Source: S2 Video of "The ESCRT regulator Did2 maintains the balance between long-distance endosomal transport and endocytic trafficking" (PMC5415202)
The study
The authors work with the fungus Ustilago maydis, a plant pathogen that grows as highly polarised hyphae. They delete did2, which encodes a regulator of the ESCRT membrane-remodelling machinery, and examine endosomes and their cargo in living hyphae.

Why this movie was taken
It compares one marker in two genotypes. Rrm4 is an RNA-binding protein for microtubule-dependent mRNA transport; earlier work found that it travels on Rab5a-positive early endosomes. Here it is fused to Gfp, the only marker shown. Signal appears dark on a light background. Top panel (wt): a hypha with the wildtype did2 allele. Bottom panel (did2Δ): a hypha lacking did2. The corresponding figure uses hyphae 6 h after induction of filamentous growth. Exposure was 150 ms per frame; the printed clock, in seconds, runs from 00.000 to 21.929. Display rate is 5 frames/s, slower than real time. Scale bar 10 µm. The frames carry no label for the hyphal tip or other structures.

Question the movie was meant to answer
How does Rrm4-Gfp behave in hyphae with and without did2, in distribution, signal and movement?

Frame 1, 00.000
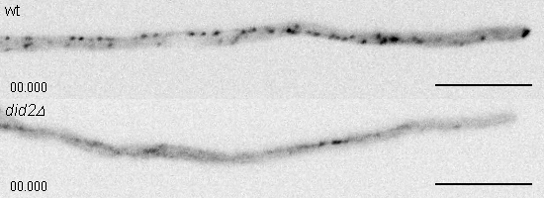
These hyphae depend on long-distance transport along microtubules. From earlier work, kinesin-3 and dynein shuttle Rab5a-positive early endosomes in both directions, and Rrm4, tethered to these endosomes by the adaptor Upa1, carries mRNAs and associated ribosomes along the hypha. Did2 acts on the same organelles from another side: in other fungi it helps recruit the ATPase Vps4, which disassembles ESCRT-III as endosomes mature. The experiment therefore asks whether a maturation defect changes how Rrm4 is carried.

In the wild-type hypha, much of the Rrm4-Gfp is concentrated in discrete puncta spread along the cell, as expected if it sits on many separate endosomes. Some puncta crowd into clusters, and a strong focus sits at the visible hyphal end, probably a place where carriers gather before turning back.

In the did2Δ hypha, Rrm4-Gfp is mostly diffuse in the cytoplasm, with few distinct puncta, one prominent elongated cluster and no comparable focus at the end. Less Rrm4 per endosome, fewer endosomes suited to carry it, or less protein overall could each explain this. At 150 ms, motor-driven movement of a few µm/s would smear a punctum by only a few tenths of a micrometre, so blur alone is unlikely to account for it. One frame cannot yet show which particles move.

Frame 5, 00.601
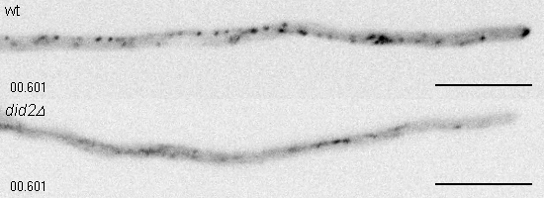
Motors are carrying Rrm4-loaded carriers in both directions through the wild-type hypha. In the stretch far from the visible end, two neighbouring Rrm4-Gfp puncta part: one heads toward that end and the other away, each covering about 1.7 µm in 0.6 s, or nearly 3 µm/s. Such steady, directed runs fit endosomes on microtubules rather than diffusion. Kinesin-3 and dynein are the expected motors, but direction alone cannot assign them, because earlier work found antiparallel microtubules in these hyphae. Meanwhile the focus at the end persists and the dense cluster rearranges without dispersing, perhaps because carriers pause or cross there.

In did2Δ, Rrm4-Gfp remains mostly diffuse. Its prominent cluster briefly compacts, then stretches and extends slightly toward the visible end, so some carriers there probably still move. With so few distinct puncta, their speed cannot be compared reliably with wild type: the clear difference so far is how much Rrm4 is visibly concentrated on carriers.

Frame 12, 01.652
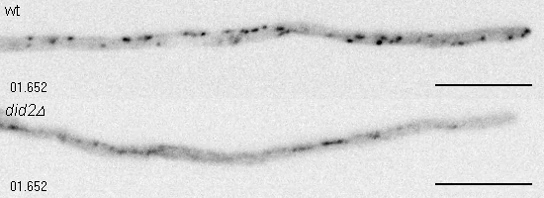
In wild type, the Rrm4-loaded carriers are now leaving their gathering sites. The dense cluster, which had rearranged without dispersing, splits into two groups. Its outermost bright punctum runs away from the visible end at about 2.5 µm/s over the last 0.3 s, while other puncta stay behind or shift toward the end. At the end itself, the single focus loosens after about 1 s and puncta trail back roughly 1.5 µm. This supports the idea that carriers collect there and then leave inward. In other work such departures need dynein taking over from kinesin-3, but the motors are not shown here. Both sites look like temporary gatherings of endosomes, not fixed structures.

In did2Δ, Rrm4-Gfp is still mostly diffuse, and the elongated cluster changes shape but moves only slightly. Faint carriers do travel, however. One weak punctum moves away from the inner edge of the cluster, about 2 µm inward in 0.75 s, and another closer to the end comes inward by nearly 2 µm before slowing. Their speed, about 2 µm/s, resembles wild type's, so motor-driven movement probably persists on carriers that show little Rrm4.

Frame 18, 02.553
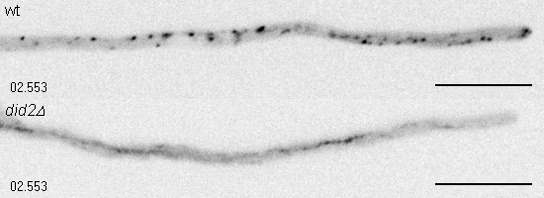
Carriers on the wild-type hypha's microtubules meet and pass on within fractions of a second, so a bright Rrm4 spot can be several endosomes overlapping. In the mid-hypha, two puncta merge within 0.3 s and separate again by 2.253. One then heads inward and the other toward the visible end, meeting another inward-moving carrier in a new bright spot. This favours crossing or brief contact over lasting fusion, though the puncta cannot be identified while merged. That inward-moving carrier covers about 2 µm in 0.9 s. The former dense cluster spreads into a string of separate puncta, supporting its temporary nature. The focus at the end remains but is weaker than before carriers left it, and one that left runs on about 2 µm inward to lie beside a stationary punctum.

In did2Δ, the elongated cluster loosens and its outer part extends about 1 µm endward, while the spot nearer the end moves inward by about 1 µm and fades into a string that reaches it. On the other side of the cluster, a weak punctum keeps running inward, about 2 µm at near 2.3 µm/s. Some Rrm4 carriers therefore remain motile in both directions. Most Rrm4-Gfp stays diffuse.

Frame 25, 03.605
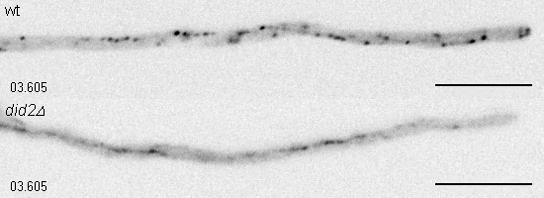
Opposing Rrm4 carriers in the wild-type hypha can use laterally offset tracks, at least in this stretch. In the mid-hypha, one punctum along one side runs inward at about 1.7 µm/s and stops for the last 0.15 s, where neighbouring carriers bunch with it. Along the opposite side, another punctum hesitates, then travels about 2.3 µm toward the visible end and closes on a carrier that has hardly moved. Direction is not sorted strictly by side, however: further inward, puncta pass both ways along the same edge, as the antiparallel microtubule bundles known from earlier work would allow (PMC4148197). Another bright punctum about 5 µm behind the end also stays almost still for most of the second. Rrm4-loaded carriers therefore alternate runs with pauses, and paused carriers probably seed the temporary clusters. Opposing motors or loss of track contact could each explain the stops.

In did2Δ, the elongated cluster breaks into small, weaker spots spread farther inward, so it too seems to be a temporary gathering. A faint spot nearer the end creeps roughly 0.7 µm endward. Some motility probably remains, but most Rrm4-Gfp stays diffuse and no endosomal enrichment like wild type's develops.

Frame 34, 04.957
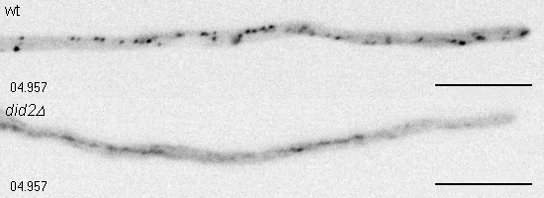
Wild-type Rrm4 carriers pass stationary neighbours without dislodging them, which supports separate tracks. In the mid-hypha, a bright punctum, probably the one that had just stopped, runs about 3 µm inward in 1.35 s. It passes a faint, laterally offset punctum that hardly moves, then closes on another paused carrier, so pauses again seem to build a cluster. Just endward, a spot that brightens at about 4.5 s resolves into two puncta heading opposite ways, as expected from crossing. Near the inner edge, another carrier creeps endward at only about 1.4 µm/s beside a stationary one. Speed therefore varies among carriers, perhaps with motor engagement. The focus at the end tightens and a new bright gathering forms about 7 µm behind it.

In did2Δ, most Rrm4-Gfp remains diffuse, and one compact spot stays almost still before shifting slightly inward. Two weak puncta make directed endward movements. The one nearer the end waits until about 4.2 s, then covers about 1.4 µm in 0.75 s, while one in the inner hypha advances nearly 2 µm at about 1.6 µm/s. Motors therefore still seem able to move weakly loaded carriers, although other spots fade or become too faint to follow.

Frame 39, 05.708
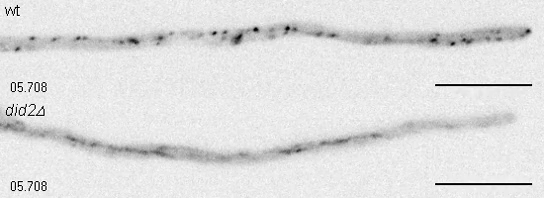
Wild-type carriers sustain fast runs past paused ones, so much clustering continues to look like traffic meeting rather than stable joining. In the inner mid-hypha, one Rrm4-Gfp punctum runs inward about 2 µm in 0.75 s (near 2.7 µm/s) until it lies beside a faint, almost motionless punctum, while another separates endward. Nearby, an endward carrier moves at a similar speed, merges with an almost stationary spot at about 5.4 s, then apparently emerges beyond it. The bright gathering behind the end loosens, with one punctum leaving inward while another, already ahead of it, runs about 2 µm toward the end. An oblique patch in the mid-hypha stays put throughout. Pauses therefore vary in length; that patch may be several carriers stalled together.

In did2Δ, a compact spot also stays in place, but a weak punctum parts from it and moves more than 1 µm inward at near 2 µm/s. Nearer the end, one faint punctum shifts inward by a similar distance and another continues endward about 1.5 µm before it can no longer be followed. Carriers thus still move both ways. Rrm4-Gfp remains mainly diffuse, so weak endosomal enrichment is still the clearer difference.

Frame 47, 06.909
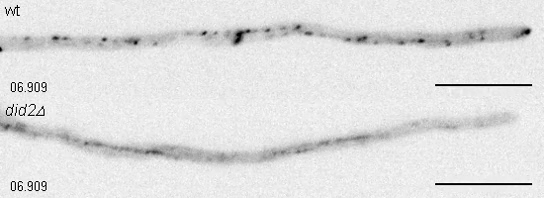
Wild-type carriers can meet repeatedly without losing direction or speed, which is the clearest evidence so far that many bright Rrm4 spots are crossings rather than fusions. In the inner hypha, one punctum runs about 3.4 µm endward in 1.2 s (near 2.8 µm/s), overlapping one inward-moving carrier at 6.158 and a second group at 6.759, with puncta separating both ways after each meeting. The second group is a close pair moving inward together at about 2 µm/s, perhaps on one microtubule. Along the opposite side, a punctum paused at first speeds up inward to about 2.4 µm/s, so some pauses end in renewed runs. At the hyphal end, a carrier coming endward at about 2.4 µm/s reaches the focus at about 6.8 s and the focus strengthens markedly, direct evidence that arriving endosomes feed it. The oblique mid-hyphal patch stays in place but becomes denser, probably by gaining carriers too.

In did2Δ, a weak punctum finishes a short inward movement of about 1 µm within the first 0.3 s, then stops for the rest of the interval, and the compact spot behind it thins. Rrm4-Gfp remains mostly diffuse, and no comparable long run can be followed here, although weakly loaded carriers could escape detection.

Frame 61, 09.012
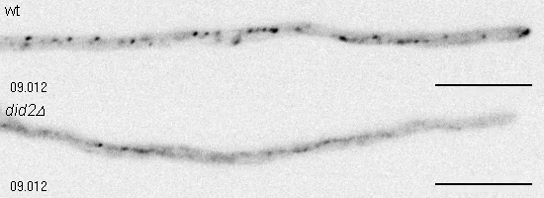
Wild-type carriers that had stalled together are released as a convoy, which supports reading the oblique mid-hyphal patch as a temporary traffic jam. By about 7.7 s its densest Rrm4-Gfp lies on one side of the hypha. Over the next 1.3 s this group moves about 2.4 µm endward at roughly 2 µm/s, stretching into a string as a carrier ahead of it runs at a similar pace. A fainter remnant stays put, so not all carriers resume together. Restored motor engagement or clearance of opposing traffic could explain the release. The focus at the end stays compact for most of the interval, then trails slightly inward.

In did2Δ, several carriers now move. One Rrm4 punctum in the inner hypha creeps about 1.4 µm endward, mostly after 7.7 s at near 1 µm/s, and ends more distinct. Opposite to it, a dense spot that had been still starts inward at about 8.6 s and covers 1 µm by the end of the interval. In the mid-hypha, a faint punctum leaves a stationary spot at about 8 s and runs inward more than 2 µm at near 2.5 µm/s, as fast as in wild type. Motors thus still work on some carriers, while most Rrm4-Gfp remains diffuse.

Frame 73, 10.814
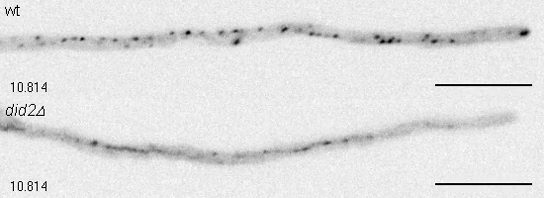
Wild-type Rrm4 carriers can travel as close pairs, as expected if endosomes share a microtubule or are physically linked. Behind the hyphal end, two bright puncta about 1 µm apart run endward together for about 3 µm at roughly 2.2 µm/s, slipping past a laterally offset punctum that stays put; this again favours separate tracks. Slightly ahead, endward and inward carriers meet in a bright spot that stalls until about 9.9 s, then its main part moves on endward at a similar speed. An inward carrier on the other side approaches at about 2 µm/s but slows to a near halt as they meet. Some crossings may therefore hinder movement, though a chance pause is equally possible. An oblique mid-hyphal spot, probably the earlier patch's remnant, does not move, so stalls can last seconds.

In did2Δ, the dense spot that had just set off continues inward. It covers about 2.5 µm at roughly 2 µm/s, overlaps a stationary spot near 9.8 s, then apparently emerges beyond it, weaker, leaving a punctum behind. This is a directed run at wild-type speed and a crossing like those in wild type, so at least some Rrm4 carriers keep processive transport without Did2. The punctum that had crept endward drifts about 0.5 µm back, and most Rrm4-Gfp remains diffuse.

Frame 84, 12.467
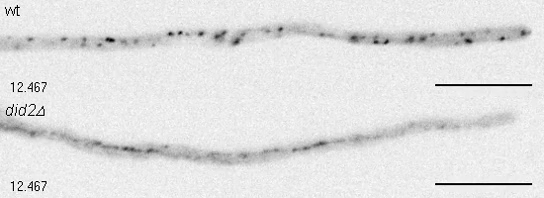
Wild-type hyphae keep recycling Rrm4 carriers out of the visible end. The terminal focus stays compact until about 11.4 s, then loosens, and one Rrm4-Gfp punctum runs inward at about 2 µm/s, leaving a weaker focus. In other work, dynein drives such departures.

Further back, endward and inward traffic piles into one dense spot by 11.866, but within 0.3 s it opens into several puncta, which then spread to both sides of the meeting point. Even this tight gathering is therefore more likely crossing traffic than fusion, although individual carriers cannot be assigned through it. Closer to the end, another carrier leaves a brief three-punctum crossing and runs about 2.4 µm endward at 2.3 µm/s. The oblique mid-hyphal spot still does not move, so a local block or detachment from the track is plausible.

In did2Δ, the inner punctum that had drifted back stays put and becomes less distinct, and a spot nearer the end brightens only briefly. One faint punctum in the outer half appears to run about 3 µm endward, but it is barely above the diffuse signal. No bright carrier makes a long run in this interval, and most Rrm4-Gfp remains diffuse.

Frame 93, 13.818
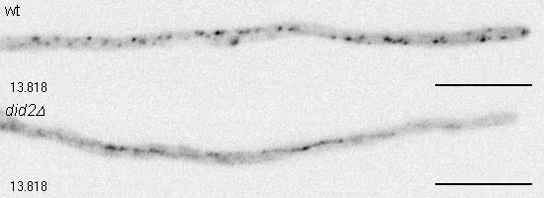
Paused wild-type carriers re-enter traffic while others stay locked in place, so stalling seems to be set carrier by carrier rather than by a general stop in transport. In the inner hypha, a dense Rrm4-Gfp spot holds still briefly, then opens into a string, and its leading punctum moves about 2.5 µm endward at roughly 2 µm/s. Behind the end, a bright endward punctum speeds up from near 1 to about 2 µm/s and closes on a fainter, laterally offset carrier that is slowing. The punctum that left the end continues inward and meets endward carriers in a dense spot at 13.518. The terminal focus is compact but stays weak, so the departure has not yet been made good by new arrivals. The oblique mid-hyphal spot stays put as its neighbours rearrange, favouring a local block or loss of track contact.

In did2Δ, the inner punctum that had stayed put sets off endward at about 13.0 s, covers more than 1 µm by the end of the interval at about 1.5 µm/s and becomes denser. Nearer the end, a faint punctum shifts inward by about 1.5 µm. Carriers therefore still start and stop in both directions, although most Rrm4-Gfp remains diffuse.

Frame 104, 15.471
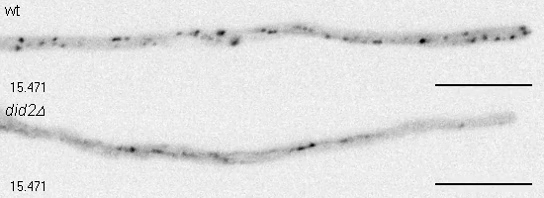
Directed Rrm4 transport without Did2 is clear in this interval. In the inner did2Δ hypha, the punctum that had just set off keeps going endward, covering about 2.4 µm at a steady 1.5 µm/s; it overlaps a weak spot on the way, then separates from it as a compact, bright punctum. So even, one-way movement supports motor-driven transport over drift, a little slower than most wild-type runs. Nearer the end, a faint punctum travels about 2 µm inward and stops, and a mid-hyphal spot shifts about 1 µm inward toward its stationary neighbour. Most Rrm4-Gfp remains diffuse, so weak loading or scarce suitable carriers remain plausible.

In wild type, a bright carrier leaves a dense meeting point and runs about 3.6 µm endward at 2.2 µm/s, slowing in the last 0.3 s as it catches a pair that has nearly stopped. Another carrier leaves that point inward, again fitting crossing traffic. The oblique mid-hyphal spot stays locked, and a second bright spot holds beside it, perhaps at the same obstruction.

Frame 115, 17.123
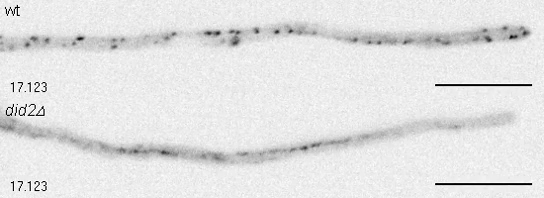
A wild-type Rrm4 carrier can hold one direction for seconds while the traffic around it stops and reorganises. In the inner hypha, an initially elongated Rrm4-Gfp spot, probably two carriers close together, runs about 3.8 µm inward at a near-constant 2.3 µm/s. Further inward, a paused punctum waits about 0.3 s, then moves endward, merges with inward-moving carriers and opens again into separate puncta, once more fitting crossing. The dense meeting point behind the end likewise holds briefly, then spreads by 16.071 into a string reaching inward while another punctum moves endward. Its brightness therefore came largely from overlapping carriers. The oblique mid-hyphal spot stays locked despite passing traffic.

In did2Δ, the inner punctum that had advanced endward stops and weakens within about 0.6 s, so its run ends here; a faint spot ahead of it probably carries on endward to a new gathering. Nearer the end, a weak punctum leaves a stationary spot at about 16.5 s and moves more than 1 µm inward. The prominent mid-hyphal punctum stretches, compacts and stretches again near the same place, perhaps through carriers shifting past one another. Most Rrm4-Gfp remains diffuse.

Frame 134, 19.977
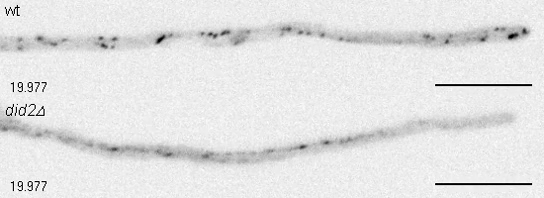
A wild-type Rrm4 carrier keeps travelling inward for several micrometres before meeting opposing traffic. After a slow start beside the oblique mid-hyphal spot, a bright Rrm4-Gfp punctum, probably more than one carrier, moves about 4.6 µm inward from 17.573 at roughly 1.9 µm/s. Over the last second, another follows 1.1 to 1.4 µm behind at a similar pace, like the earlier convoys. A carrier running endward at about 2 µm/s reaches the leader, and they overlap in a dense elongated spot; whether they pass is not yet visible. A dense gathering beside the stalled oblique spot drifts inward, then opens into a string. The oblique spot stays in place but dims, perhaps as a carrier leaves it or shifts out of focus. Puncta near the hyphal end bunch into a dense spot about 1.5 µm behind it.

In did2Δ, a faint carrier that had started inward nearer the end runs on about 5 µm at a steady 1.8 µm/s, matching wild type's pace though far weaker in Rrm4. In the inner hypha, a dense punctum gathers by 18.8 s, then moves about 2 µm inward. A mid-hyphal punctum holds still, then shifts about 1 µm endward. Long runs therefore survive on some carriers, while most Rrm4-Gfp remains diffuse.

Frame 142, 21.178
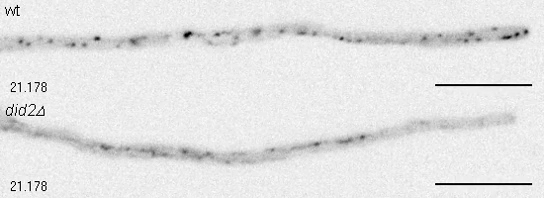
Motor-driven transport without Did2 continues in both directions. In the did2Δ hypha, one compact mid-hyphal Rrm4-Gfp punctum keeps moving endward, about 1.5 µm at roughly 1.3 µm/s, while weak spots ahead shift the same way and spread into a string. Further inward, a dense punctum moves about 0.9 µm inward and weakens, and another between them travels inward about 1.6 µm as it stretches and fades. These speeds lie at or below the slow end of wild type's. Most Rrm4-Gfp remains diffuse, so poor endosomal enrichment is still the main difference.

In wild type, the dense meeting spot resolves as crossing traffic. Its main part continues inward about 2.9 µm at 2.4 µm/s, dimming and broadening as carriers spread or leave focus, while weaker puncta separate endward. A string behind it bunches and also runs inward. The long-stalled oblique spot finally breaks into faint spots, favouring a very long pause over a permanent block, though defocus could contribute. The dense spot near the hyphal end opens into a string.

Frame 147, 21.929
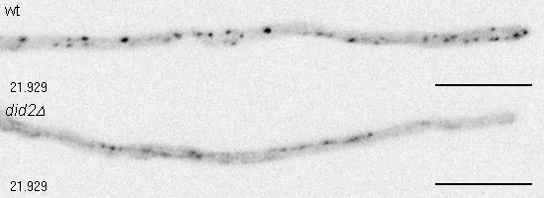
Transport without Did2 goes on to the last frame. In the did2Δ hypha, two Rrm4-Gfp puncta toward the end each advance about 0.8 to 1.1 µm endward, and the inner one slows after 21.6 s. Further inward, a weak spot turns back endward and gathers into a denser one. The hyphal end stays put, so whole-cell drift is unlikely. Most Rrm4-Gfp remains diffuse and the end lacks a focus, so weaker endosomal enrichment and sparser visible traffic remain the main differences. Whether carriers are underloaded or scarce cannot be told from Rrm4 alone.

In wild type, traffic still gathers and disperses. A dense mid-hyphal spot opens into puncta leaving both ways, while closer to the end an endward group meets an inward-moving punctum and forms a new dense spot. The inward-moving group that had dimmed and broadened compacts again as it slows to about 1.3 µm/s, so its carriers had not permanently dispersed. Carriers remain concentrated at the hyphal end.

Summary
Rrm4 moves through *U. maydis* hyphae on early endosomes which, from earlier work, kinesin-3 and dynein carry along microtubules. In the wild-type hypha, Rrm4-Gfp puncta travelled both ways, mostly at about 1.7 to 2.8 µm/s. Carriers met and separated within fractions of a second (2.253, 6.158 to 6.909), so many bright spots were probably crossings rather than fusions. Others paused, bunched and resumed: a stalled group left as a convoy between 7.7 and 9.012, and an oblique mid-hyphal spot held for seconds before breaking up by 21.178. Carriers gathered at the hyphal end throughout. Some left inward (about 1 s and 11.4 to 12.467), each departure weakening the focus, and an arriving carrier refilled it at about 6.8 s.

In the did2Δ hypha, Rrm4-Gfp stayed mostly diffuse from 00.000 to 21.929, with few, weak puncta and no terminal focus. Its clusters also formed and dispersed. Directed runs of about 2 to 7 µm nevertheless occurred in both directions, for example inward at 8.6 to 10.4 and 16.5 to 20.4, and endward at 13.0 to 15.471 and 19.4 to 21.929. Some carriers therefore almost certainly remain motor-driven without Did2.

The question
The movie answers partly. Distribution differs clearly: wild type concentrates Rrm4-Gfp in many puncta and at the end, whereas did2Δ leaves most of it diffuse, as 00.000, 09.012 and 21.929 show. Punctate signal is weaker in did2Δ, but total Rrm4 cannot be compared without matched display settings. Movement persists in did2Δ but is far sparser to the eye: wild type is filled with crossing tracks, some about 10 µm long (00.000 to 03.9), whereas did2Δ shows only scattered runs, mostly faint, at about 1.3 to 2.5 µm/s. Their speed overlaps wild type's, reaching about 2 µm/s (8.6 to 10.4). Motility is therefore not abolished, and fewer or dimmer moving carriers, rather than much slower ones, best describe this hypha. True frequency and run length remain open, because weakly loaded carriers are easily missed. One hypha per genotype cannot separate weaker Rrm4 loading from fewer suitable endosomes.

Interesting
1. Some wild-type carriers moved as pairs or strings about 1 µm apart (9.012 to 10.814, 19.0 to 19.977). They may share a microtubule or be physically linked. The movement is clear, the cause is a guess. Imaging Rrm4 with labelled microtubules and testing pair spacing against chance would help.

2. One oblique wild-type spot stayed put for seconds while traffic passed, then dispersed. It may mark a microtubule defect, an organelle contact or carriers off their track. I am fairly confident of the stall, though not that the same carriers stayed throughout. Co-imaging microtubules and organelles, plus photobleaching the spot, would test this.

3. The did2Δ hypha lacked a terminal focus although some puncta moved endward; one faint carrier came within about 4 µm of the end before it was lost from view (04.2 to 05.6). Carriers may lose Rrm4, turn back early or rarely reach the end. The absence is clear in this hypha, its cause uncertain. Two-colour imaging of Rab5a or Upa1 with Rrm4 in many hyphae, with Did2 restored as a control, would distinguish these.

